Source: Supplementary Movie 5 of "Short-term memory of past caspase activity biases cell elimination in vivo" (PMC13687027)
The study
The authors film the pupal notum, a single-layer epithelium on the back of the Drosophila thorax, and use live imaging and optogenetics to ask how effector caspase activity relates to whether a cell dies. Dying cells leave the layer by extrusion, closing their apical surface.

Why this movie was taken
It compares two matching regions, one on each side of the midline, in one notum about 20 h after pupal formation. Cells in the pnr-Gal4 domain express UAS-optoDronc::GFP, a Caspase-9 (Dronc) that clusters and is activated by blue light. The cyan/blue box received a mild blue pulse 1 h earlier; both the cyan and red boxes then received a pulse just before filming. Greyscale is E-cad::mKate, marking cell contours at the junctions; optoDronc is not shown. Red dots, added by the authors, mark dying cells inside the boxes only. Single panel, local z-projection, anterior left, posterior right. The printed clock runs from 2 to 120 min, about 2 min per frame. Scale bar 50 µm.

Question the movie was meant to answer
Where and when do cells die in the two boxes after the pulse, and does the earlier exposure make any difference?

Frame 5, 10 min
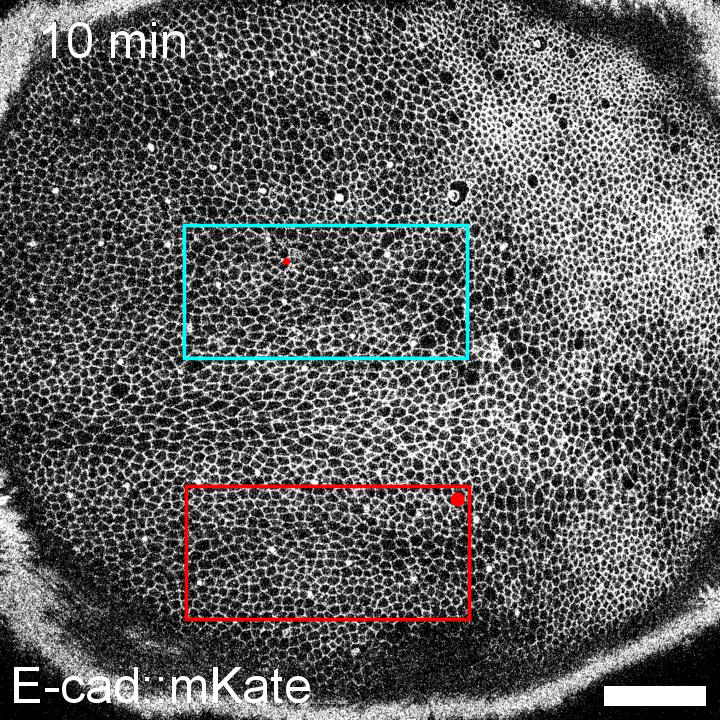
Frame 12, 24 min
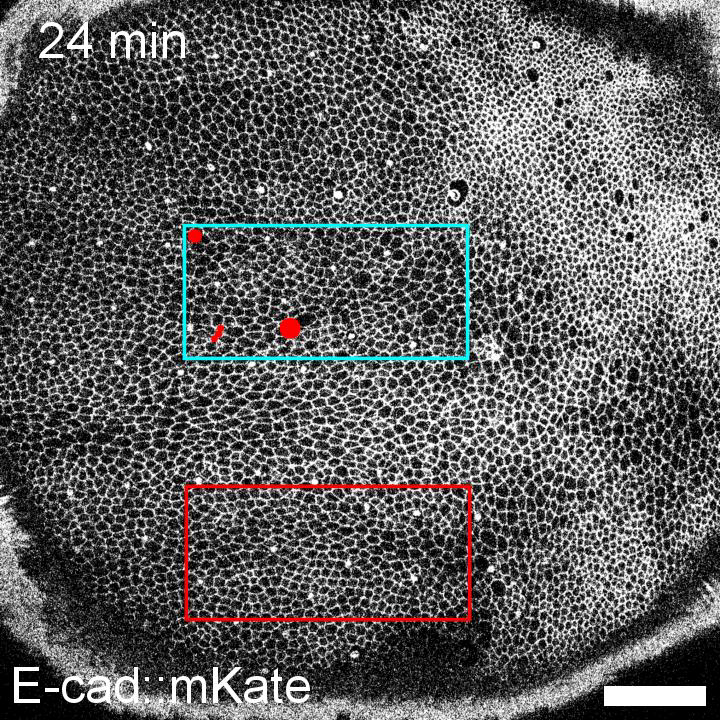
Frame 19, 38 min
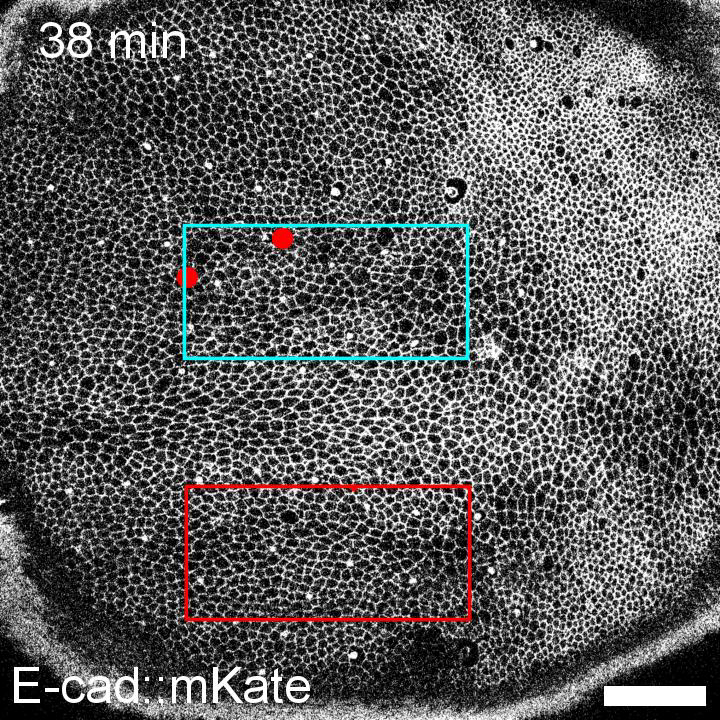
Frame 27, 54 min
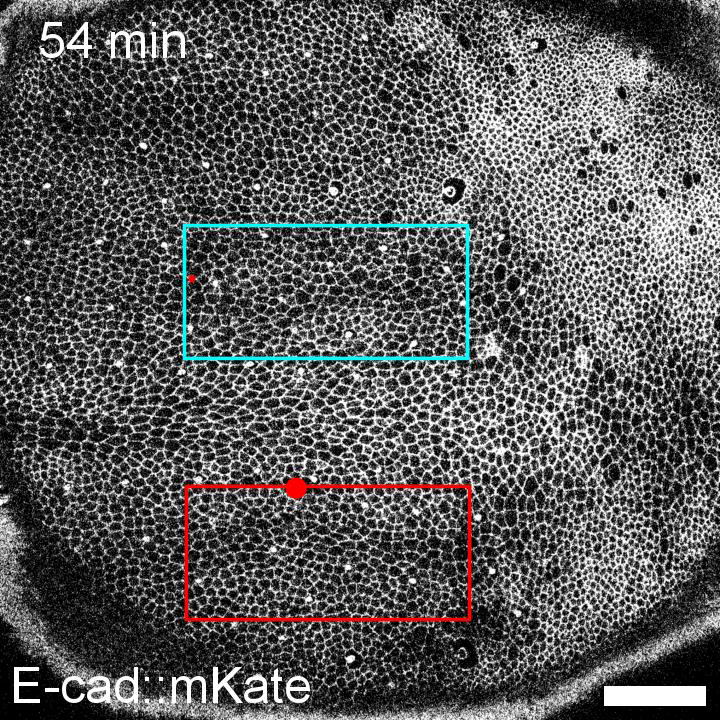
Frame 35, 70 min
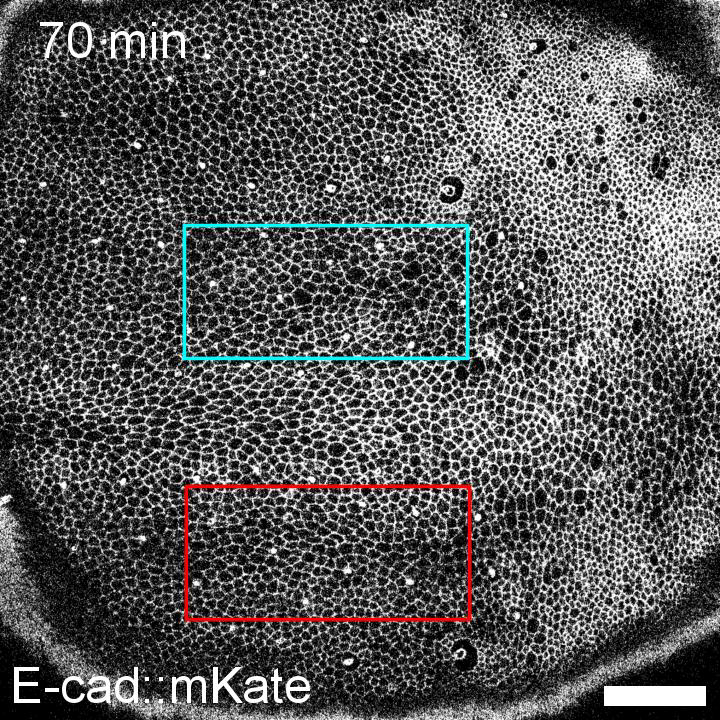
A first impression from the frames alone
Nearly all pre-exposed deaths fall in the anterior half of the region. Seen: by position of the markers, about seventeen of nineteen deaths lie in the anterior half. Only the cell from 14 min and the midline-edge cell from 56 min lie behind the middle. This is stronger than the notes' 'many anteriorly', and runs against the usual turnover pattern, which they place along the midline and posteriorly. Inference: light and history should be uniform across the box, so cells may differ in how they store or restrain caspase activity. Candidate causes are a gradient of pnr-Gal4/optoDronc, of EGFR/ERK or Diap1 protection, of mechanical compression, or uneven illumination.

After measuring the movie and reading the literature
Twice-lit fly tissue: deaths cluster toward the front
In one patch of fly skin switched twice toward cell death, 16 of the 18 cells that died lay in the front half; this may reflect a front-to-back difference in how readily these cells die that was there before, but the cause was not tested.

When a patch of the fly's back is pushed twice toward caspase activation, its cells do not die evenly. In this one notum the authors' dots mark 18 deaths in the pre-exposed box, and 16 lie in its front half. The first reader's 17 of 19 is one too many; the claim stands. What causes it was not tested: optoDronc level, caspase history and light dose were not recorded here, and no second two-pulse movie exists.

The tissue slides forward by only about 6% of the box, and undoing that changes nothing. The halves start with similar cell numbers and sizes. I saw no obvious unmarked deaths behind the middle, though a marker-free count was too noisy to confirm this.

The once-exposed box has only four deaths, all near its midline edge, too few to show whether the bias needs the first pulse. I therefore placed the same box, using large bristles as landmarks, on nota given one global pulse. Few cells die there, but all six, in two wild-type nota, are anterior; a younger notum has none. In one notum lacking hid, the gene behind natural caspase activity here, 4 of 15 are anterior. This suggests that a second pulse enlarges an existing slope.

Past caspase activity could supply it. In an unperturbed notum of similar age, the caspase sensor in this strip is stronger toward the front and fades behind. The paper argues this for the whole notum: past activity predicts sensitivity and hid RNAi flattens it. The bias then is known anterior sensitivity reaching into a region chosen as quiet.

Several measurements speak against this. The sensor dips in the most anterior bin, where deaths are most frequent, and in a second animal its baseline is flat before light. The sensor shares optoDronc's driver, and its floor also drops posteriorly. The hid notum is older and poorly fused, with 12 of 15 box deaths on one side. Under continuous light, responding posterior-lateral cells light up later, about two-fold or more lower at 18 min, converging by about 34 min. Weaker optoDronc or slower activation could thus give the same bias; that lag is finer than the supplement's one-region-per-zone curves.

By its caption, Fig. 2D displays these dots, but Fig. 2E compares only the two sides. The deciding test is to image optoDronc::GFP and a caspase sensor across the box, and to map dots in the 5-7 nota per condition already filmed. I rate endogenous history about 45%, expression or onset kinetics about 33%.

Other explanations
1. Patchy or weaker optoDronc expression posterior-laterally, or slower caspase onset there (about 33%). For: in Movie 4, under continuous light, the signal in responding cells rises later at the posterior end (18 min: 37-41 front vs 14 back on one side; 30 vs 12 on the other), converging by about 34 min; 3-35% of each bin does not respond, with no clean front-back order. Against: levels converge; hid RNAi cells there die; in Supplementary Fig. 3A a posterior-lateral box dies at the highest dose; the paper says driver variation does not explain the global map.
2. Uneven light or curvature (about 8%). Local pulses are nominally uniform 488 nm scans; the same direction appears with global pulses. Light was not measured.
3. Chance and clumping in one animal (about 8%). p near 0.001, weakened by non-independence.
4. Local Diap1, EGFR/ERK or compression (about 6%). Diap1 correlation is weak (r=-0.086 early, -0.134 late); ERK not imaged; apical areas equal at the start. Untested in this movie.
5. Marker omission or drift: drift rejected; omission unlikely but not excluded.

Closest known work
PMC13687027 (source, opened): same tissue and tool; anterior, midline and posterior sensitivity to a global pulse, explained by hid-dependent past caspase. Left as new: the count of 16 of 18 anterior within the twice-exposed lateral box. PMC9233712 (search result only, not opened): notum extrusion and caspase-driven microtubule loss; its abstract opening does not address position. Guirao 2015 and Valon 2021 natural-death maps were seen only as excerpts in the review file. Three searches returned no other paper on position-dependent caspase priming in the notum; the search was short.

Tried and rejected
Tissue drift as the cause: corrected, still 16/18. Cell number or initial apical size: near equal. Missed posterior markers: none obvious by eye; the automatic count was too noisy to decide. Landmark error in the hid RNAi box: ±15 px keeps 11 posterior. 'Runs against the usual pattern': not a puzzle, since the paper reports anterior sensitivity to optoDronc. Non-responding cells as a simple front-back gradient in Movie 4: not clean.

